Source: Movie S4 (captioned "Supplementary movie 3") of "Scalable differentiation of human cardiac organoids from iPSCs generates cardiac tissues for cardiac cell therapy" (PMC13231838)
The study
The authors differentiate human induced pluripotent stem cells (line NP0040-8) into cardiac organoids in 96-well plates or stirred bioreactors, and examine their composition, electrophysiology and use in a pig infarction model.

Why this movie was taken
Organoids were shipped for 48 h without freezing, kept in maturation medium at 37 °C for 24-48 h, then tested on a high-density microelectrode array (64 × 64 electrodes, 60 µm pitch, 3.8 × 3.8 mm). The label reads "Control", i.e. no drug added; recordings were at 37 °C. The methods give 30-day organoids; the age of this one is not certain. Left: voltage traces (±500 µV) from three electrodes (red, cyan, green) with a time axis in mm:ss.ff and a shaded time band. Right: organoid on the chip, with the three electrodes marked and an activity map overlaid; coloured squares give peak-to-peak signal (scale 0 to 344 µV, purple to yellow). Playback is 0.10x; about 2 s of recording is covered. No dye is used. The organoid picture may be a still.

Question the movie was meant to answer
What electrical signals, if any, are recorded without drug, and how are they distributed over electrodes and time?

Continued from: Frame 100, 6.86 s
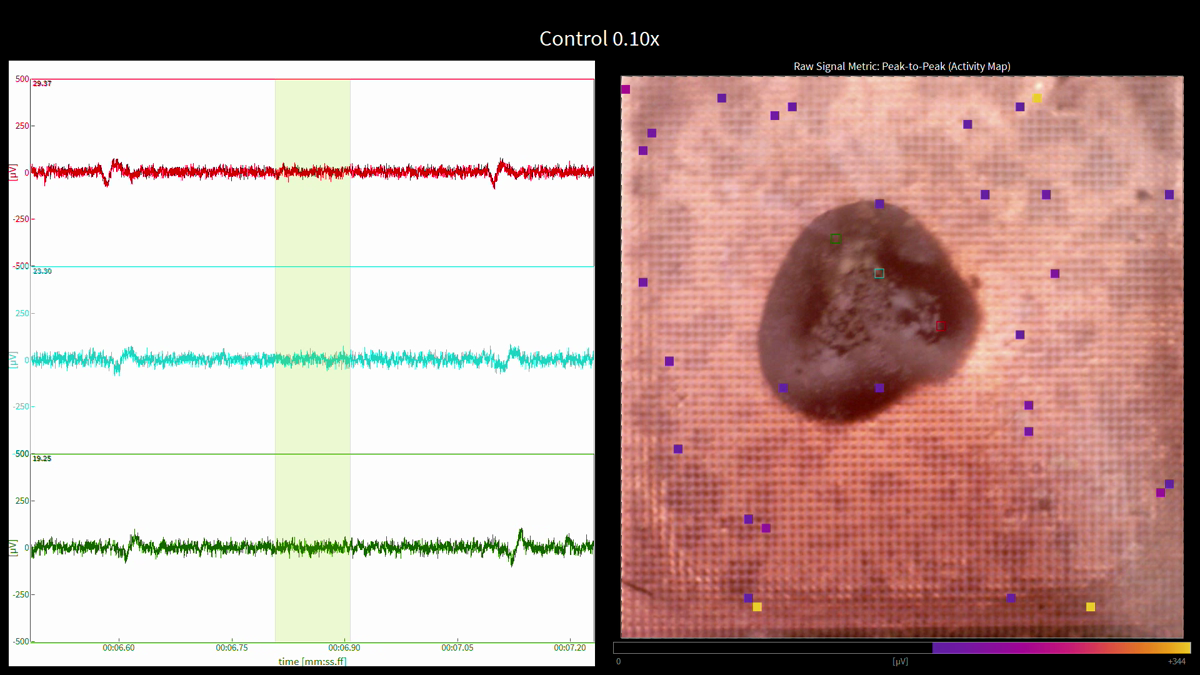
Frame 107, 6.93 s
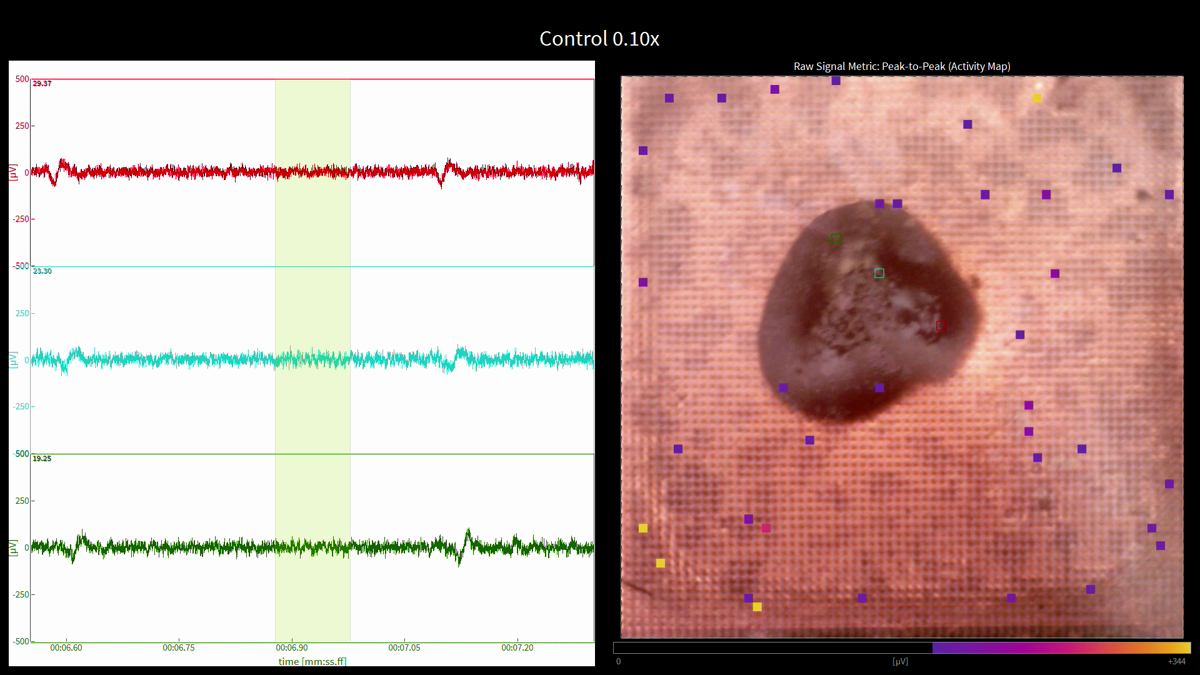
The organoid is still between beats, about 0.3 to 0.4 s after its last one. Its cardiomyocytes show no extracellular sign of firing, and all three marked sites stay at baseline up to about 6.98 s. Pacemaker-like cells are probably drifting toward the threshold they will reach near 7.10 s, but nothing here resolves that slow change.

The strongest new signals are not cardiac. Two electrodes near the chip's margin, more than 1 mm from the tissue, climb to the top of the scale (344 µV or more) one after the other, exceeding the marked sites' beat deflections, so they probably reflect local electrode instability. Amplitude alone therefore cannot identify living activity here; contiguity under tissue and repetition with the beat can. Most scattered squares persist because the window still contains 6.90 s.

After the coming beat, green shows a small bump near 7.20 s. It has no clear counterpart after the previous beat, so it is weak evidence for repolarisation.

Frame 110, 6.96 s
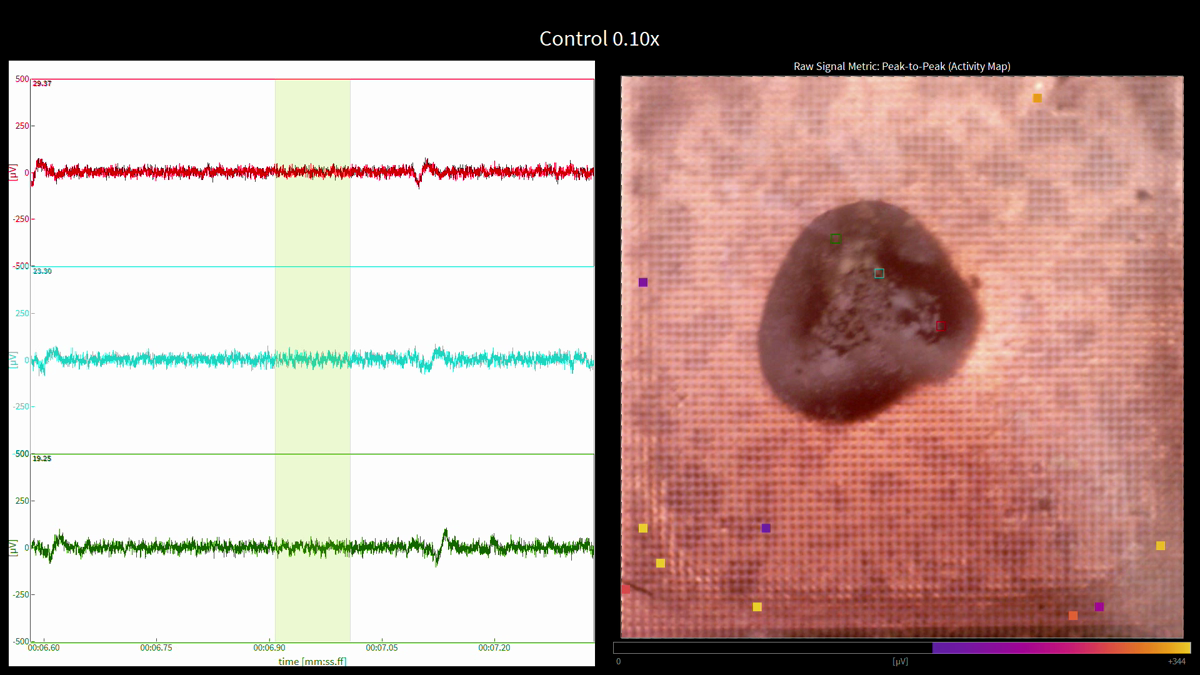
The organoid is still in its diastolic pause, and its cardiomyocytes produce no detectable firing 0.32 to 0.42 s after red's last trough. All three traces are flat up to about 7.01 s, and no electrode under the tissue is above threshold. No extra beat intrudes, so the pacemaker-like cells are probably still drifting toward their firing near 7.10 s, a change these electrodes do not resolve.

The four isolated squares under the tissue or at its edge vanish together with most of those on bare chip, between 6.95 and 6.96 s, as the window leaves 6.90 s. That shared ending ties them to the chip-wide disturbance rather than to local cardiac activity. The few survivors, including new ones at the margin, all lie well away from the organoid.

Green's bump near 7.20 s follows its trough by only about 75 ms. Repolarisation in stem-cell-derived cardiomyocytes usually takes hundreds of milliseconds, so it is an even weaker candidate than I suggested.

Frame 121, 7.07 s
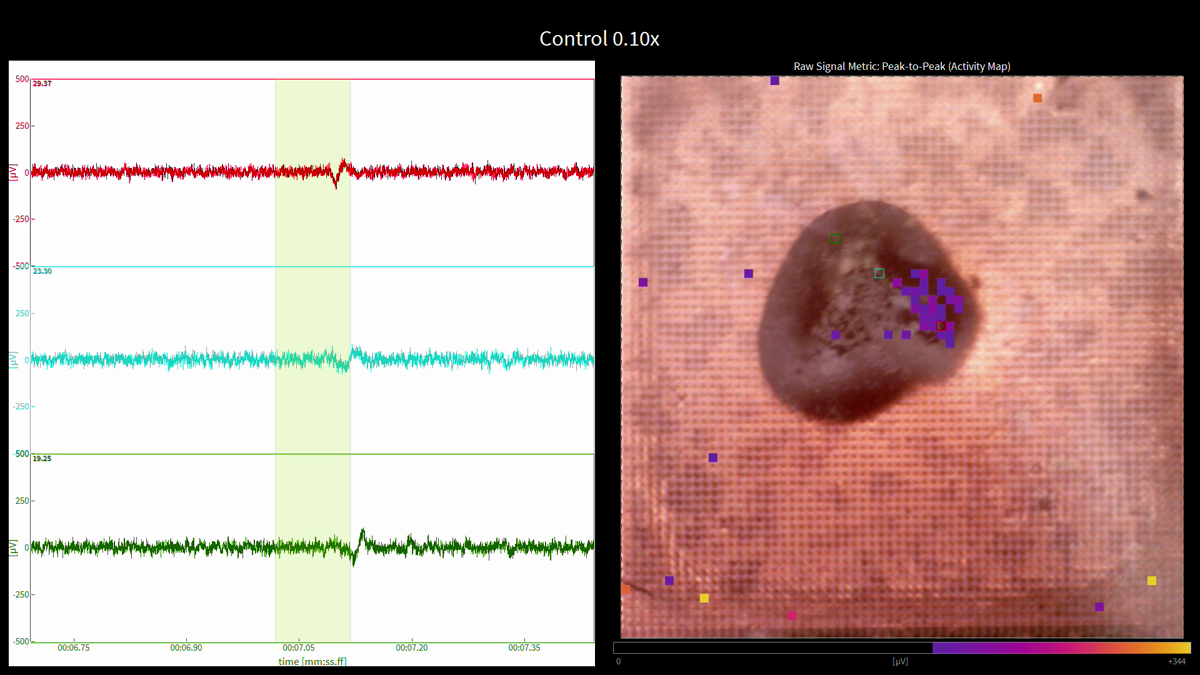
The organoid fires again on schedule: cardiomyocytes around red depolarise near 7.10 s, probably as sodium and calcium entry spreads through gap junctions. About 30 electrodes there light up, nearly all within 20 ms. They occupy much the same patch as in the two previous beats. Green's lobe is still dark because its trough, near 7.12 s, is only at the window's leading edge.

No chip-wide burst accompanies this onset, as only about ten scattered electrodes are lit on bare chip. The patch therefore does not depend on that interference. With traces showing four beats about 0.51 s apart, a steady pacemaker remains the simplest explanation.

Within the lobe, the first electrodes to light lie beside red and at the organoid's edge, and those farther inward follow over the next 10-20 ms. This supports the inward spread inferred from the previous beat's clearing, although amplitude also affects when a square lights. One electrode close to cyan lights about 40 ms before the patch, before red's deflection enters the window; it also lit alone in the pause near 6.42 s, so it is probably unstable rather than leading the beat.

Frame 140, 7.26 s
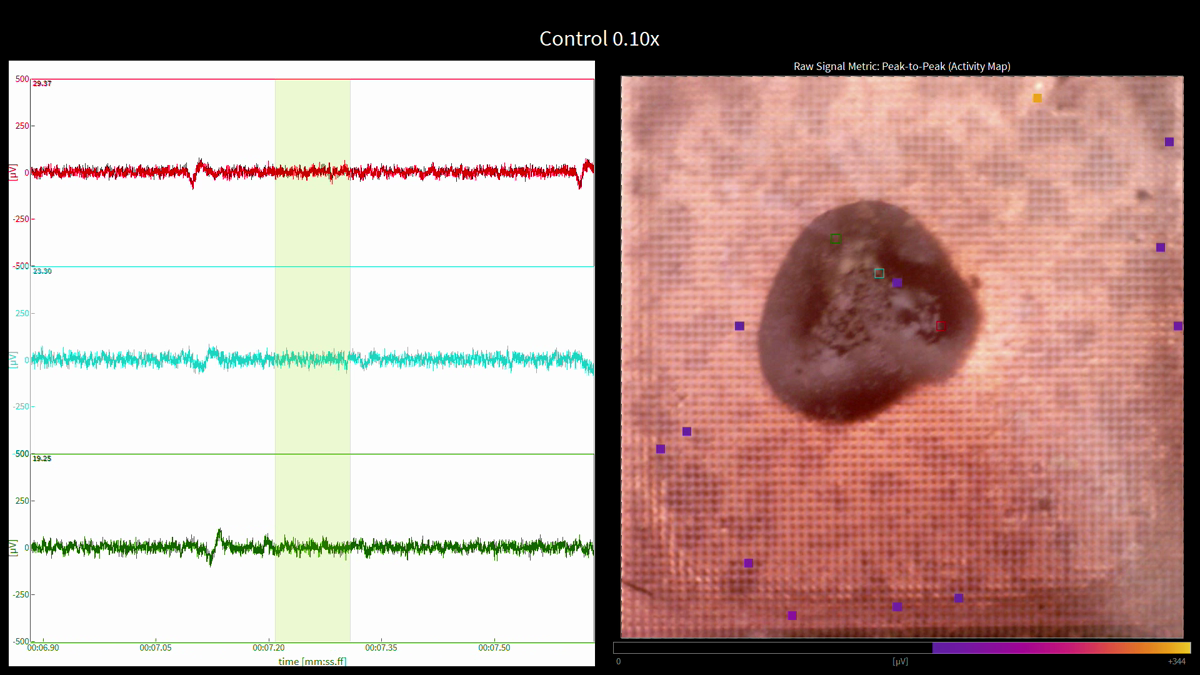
The organoid completes this beat as it did the last: excitation reaches the far lobe, then the tissue goes electrically quiet. A few electrodes near green join the red patch by 7.10 s and remain at 7.17 s, after that patch has gone, so the cells there fired later. With only a few far-lobe electrodes above threshold again, the dozen seen near 6.10 s remains the exception, perhaps boosted by interference. The cardiomyocytes are now probably repolarising, which is not resolved here; green's bump near 7.20 s has no matching patch on the map.

The electrode near cyan that lit early outlasts the patch and lights again now with no beat in the window. It is therefore probably noisy and says nothing about the direction of spread.

About ten squares appear off the tissue as the window reaches 7.30 s, as the 0.4 s interference rhythm predicted, roughly 200 ms after red's trough. Red's next trough, near 7.61 s, keeps the 0.51 s beat, so the two rhythms still run separately.

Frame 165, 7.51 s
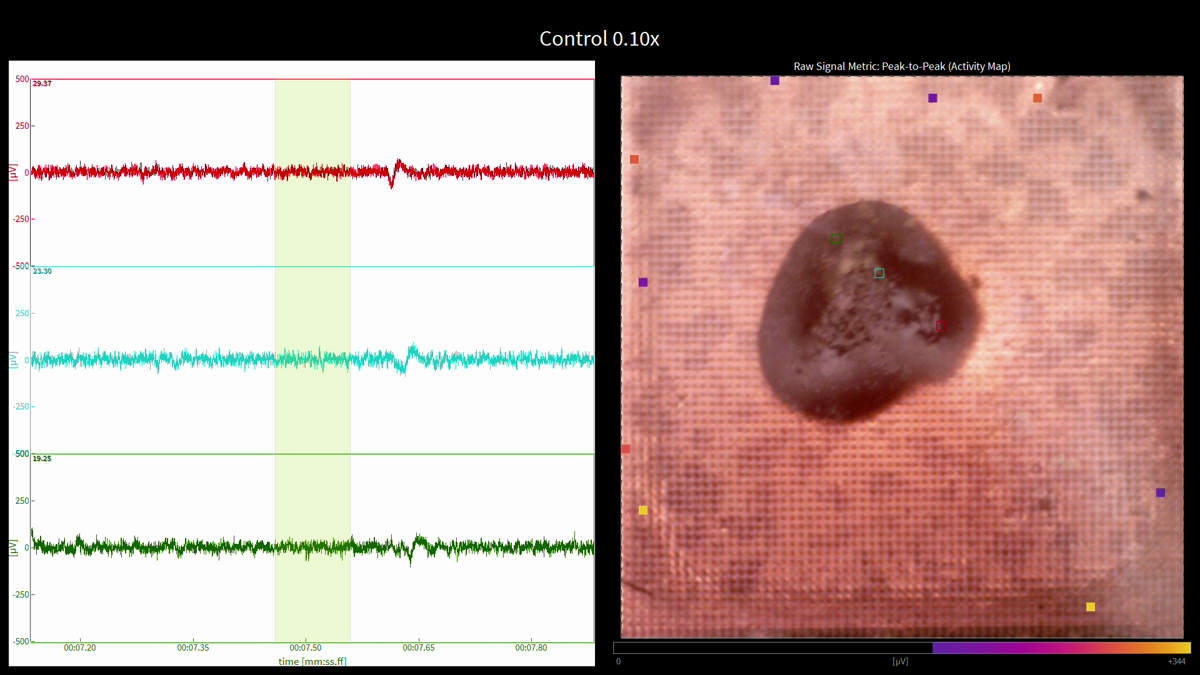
The organoid passes through another electrical pause without an extra beat. From 7.30 to 7.51 s no electrode under the tissue is above threshold, even as the window reaches 7.56 s. Its cardiomyocytes are probably finishing repolarisation while pacemaker-like cells drift back to threshold, both unresolved here. Ahead of the window, red, cyan and green show their next troughs near 7.61, 7.63 and 7.64 s. The 0.51 s interval, order and roughly 25 ms lag hold again, fitting one steady pacemaker and an unchanged route.

Green's bump near 7.20 s has no clear counterpart at the same delay after this coming beat, so it is probably noise. Cyan and green share a faint wiggle near 7.32 s, but it falls beside the interference and does not clearly recur after the next beat, so I would not call it repolarisation.

Most off-organoid squares are gone by 7.39 s, once the window leaves 7.30 s, as the chip-wide disturbance predicts. The few later, strong signals sit at the chip's margin, away from living tissue.

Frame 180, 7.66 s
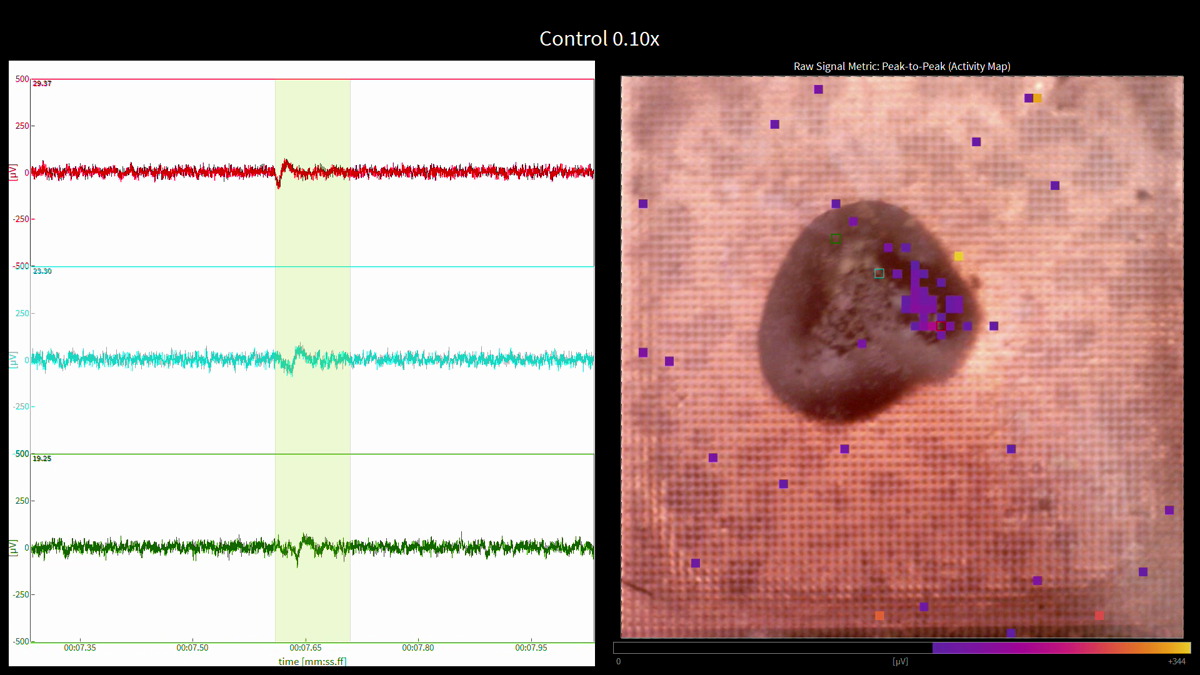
The organoid fires its fifth beat in the record, and this one gives the clearest view of how excitation spreads. Cardiomyocytes around red depolarise first, near 7.61 s, again lighting a patch of about 30 electrodes. Within about 20 ms more of recording, a sparse line of single electrodes joins it, running past cyan to the organoid's edge beyond green. Only a few squares off the tissue are lit then, so this sequence owes little to interference. It strengthens the case for one wave relayed through gap-junction-coupled cells, probably passing along this margin, although tissue above the chip could still carry part of it.

About fifteen to twenty squares then appear mostly on bare chip as the window reaches 7.70 s, roughly 90 ms after red's trough, as the 0.4 s interference rhythm predicted. The isolated newcomers on or beside the organoid, including a very strong one just outside its edge, probably belong to that burst or to noise. The cardiomyocytes are by now probably in their plateau, and the traces stay flat to about 8.02 s with no early beat.

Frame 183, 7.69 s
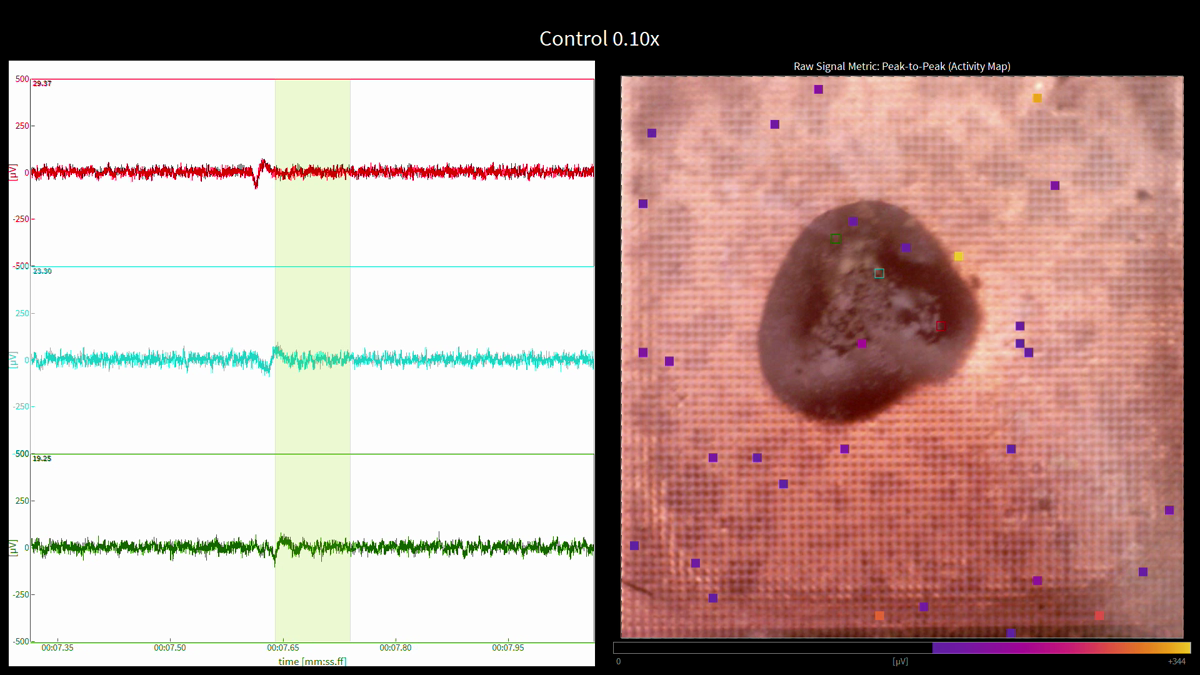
The organoid's cardiomyocytes have finished the fifth depolarisation and are probably in their plateau, held depolarised by calcium entry. The traces stay flat to about 8.06 s, so no early beat follows.

The way the map clears supports the spread proposed from this beat's onset. Nearly all of the patch around red goes dark between 7.66 and 7.67 s as the window passes its deflections. About five electrodes on its inner side, toward and past cyan, last roughly 10 ms longer. Of the two squares beyond green, the one at the organoid's edge goes next and the other is still lit. Those farther cells therefore probably fired later, in keeping with one wave relayed through gap-junction-coupled cells from red's lobe.

Two other squares persist, one beyond cyan and one under the organoid's centre. Both first appeared only as the window reached 7.70 s, together with those on bare chip, so they probably belong to that disturbance rather than to late-firing tissue. Three neighbouring squares lit on bare chip show that small clusters alone are not proof of cardiac firing.

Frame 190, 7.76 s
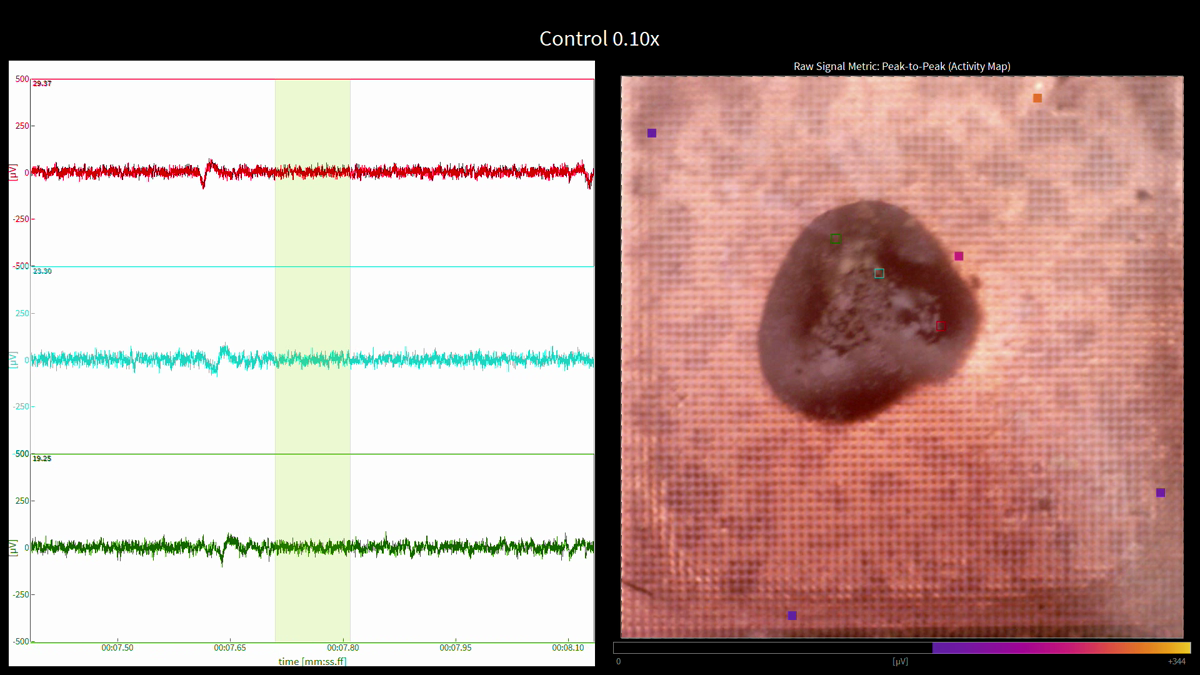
The organoid's cardiomyocytes stay electrically quiet after their fifth beat, probably held in the plateau and then beginning to repolarise, which these electrodes do not resolve. No tissue patch lights as the window moves from about 7.64-7.74 to 7.71-7.81 s. Red's next downstroke is just entering the trace near 8.13 s, again about 0.51 s after its last, so the pacemaker rhythm appears to hold; cyan and green have yet to follow.

The last square beyond green goes dark between 7.69 and 7.70 s, as the window passes green's deflection, which fits late firing there. The squares beyond cyan and under the organoid's centre last until 7.75-7.76 s, then vanish with most of those on bare chip as the window leaves 7.70 s. That shared ending confirms that they recorded interference, not late-firing tissue. The strong electrode just outside the organoid weakens but outlasts the burst, suggesting its own instability.

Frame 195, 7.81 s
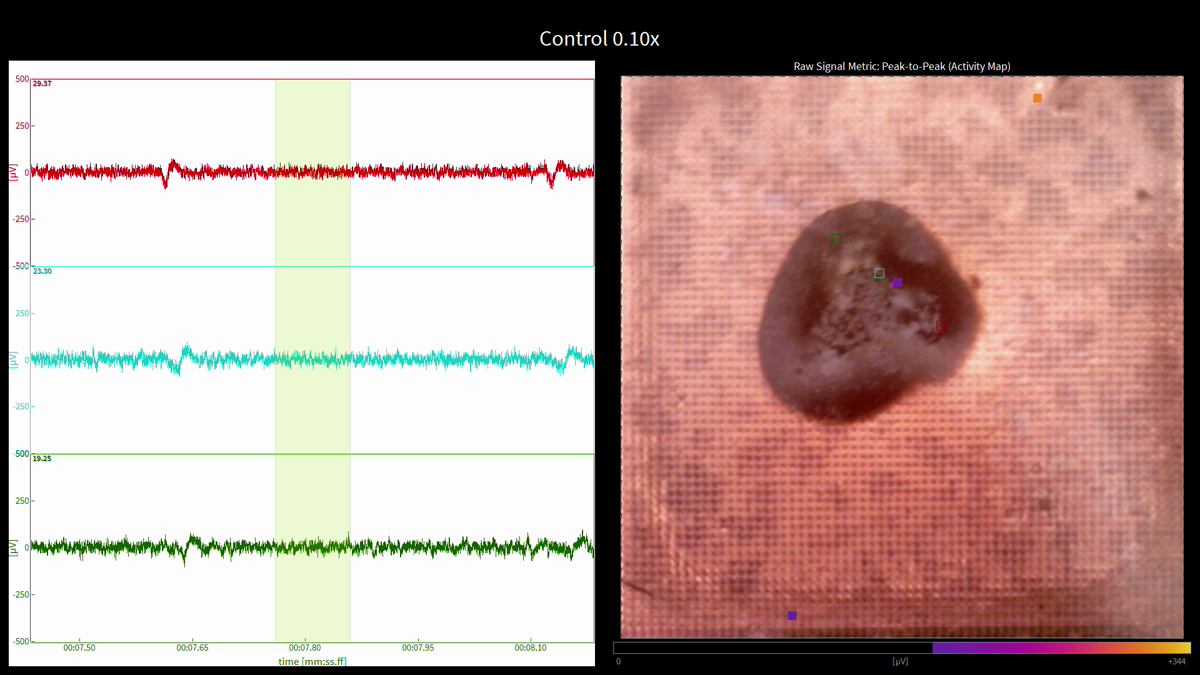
The organoid stays electrically silent about 0.15-0.25 s after its fifth beat, while its cardiomyocytes are probably still in the plateau or repolarising, which these electrodes do not resolve. The traces now show the sixth beat reaching all three sites, near 8.13 s at red, 8.14 s at cyan and 8.15 s at green. Cyan and green have therefore followed red again, with an interval of about 0.51-0.52 s and a similar lag, which fits one steady pacemaker driving intact conduction.

Green has a small wiggle near 8.10 s, before red fires. The 0.4 s interference rhythm predicts a disturbance then, so this is probably not early excitation of the far lobe.

One electrode between cyan and red lights from 7.78 s without any neighbour. It is probably the unstable electrode seen earlier near cyan, since coupled tissue should recruit adjacent sites. The strong electrode just outside the organoid goes dark by 7.77 s, with no tissue event accompanying it.

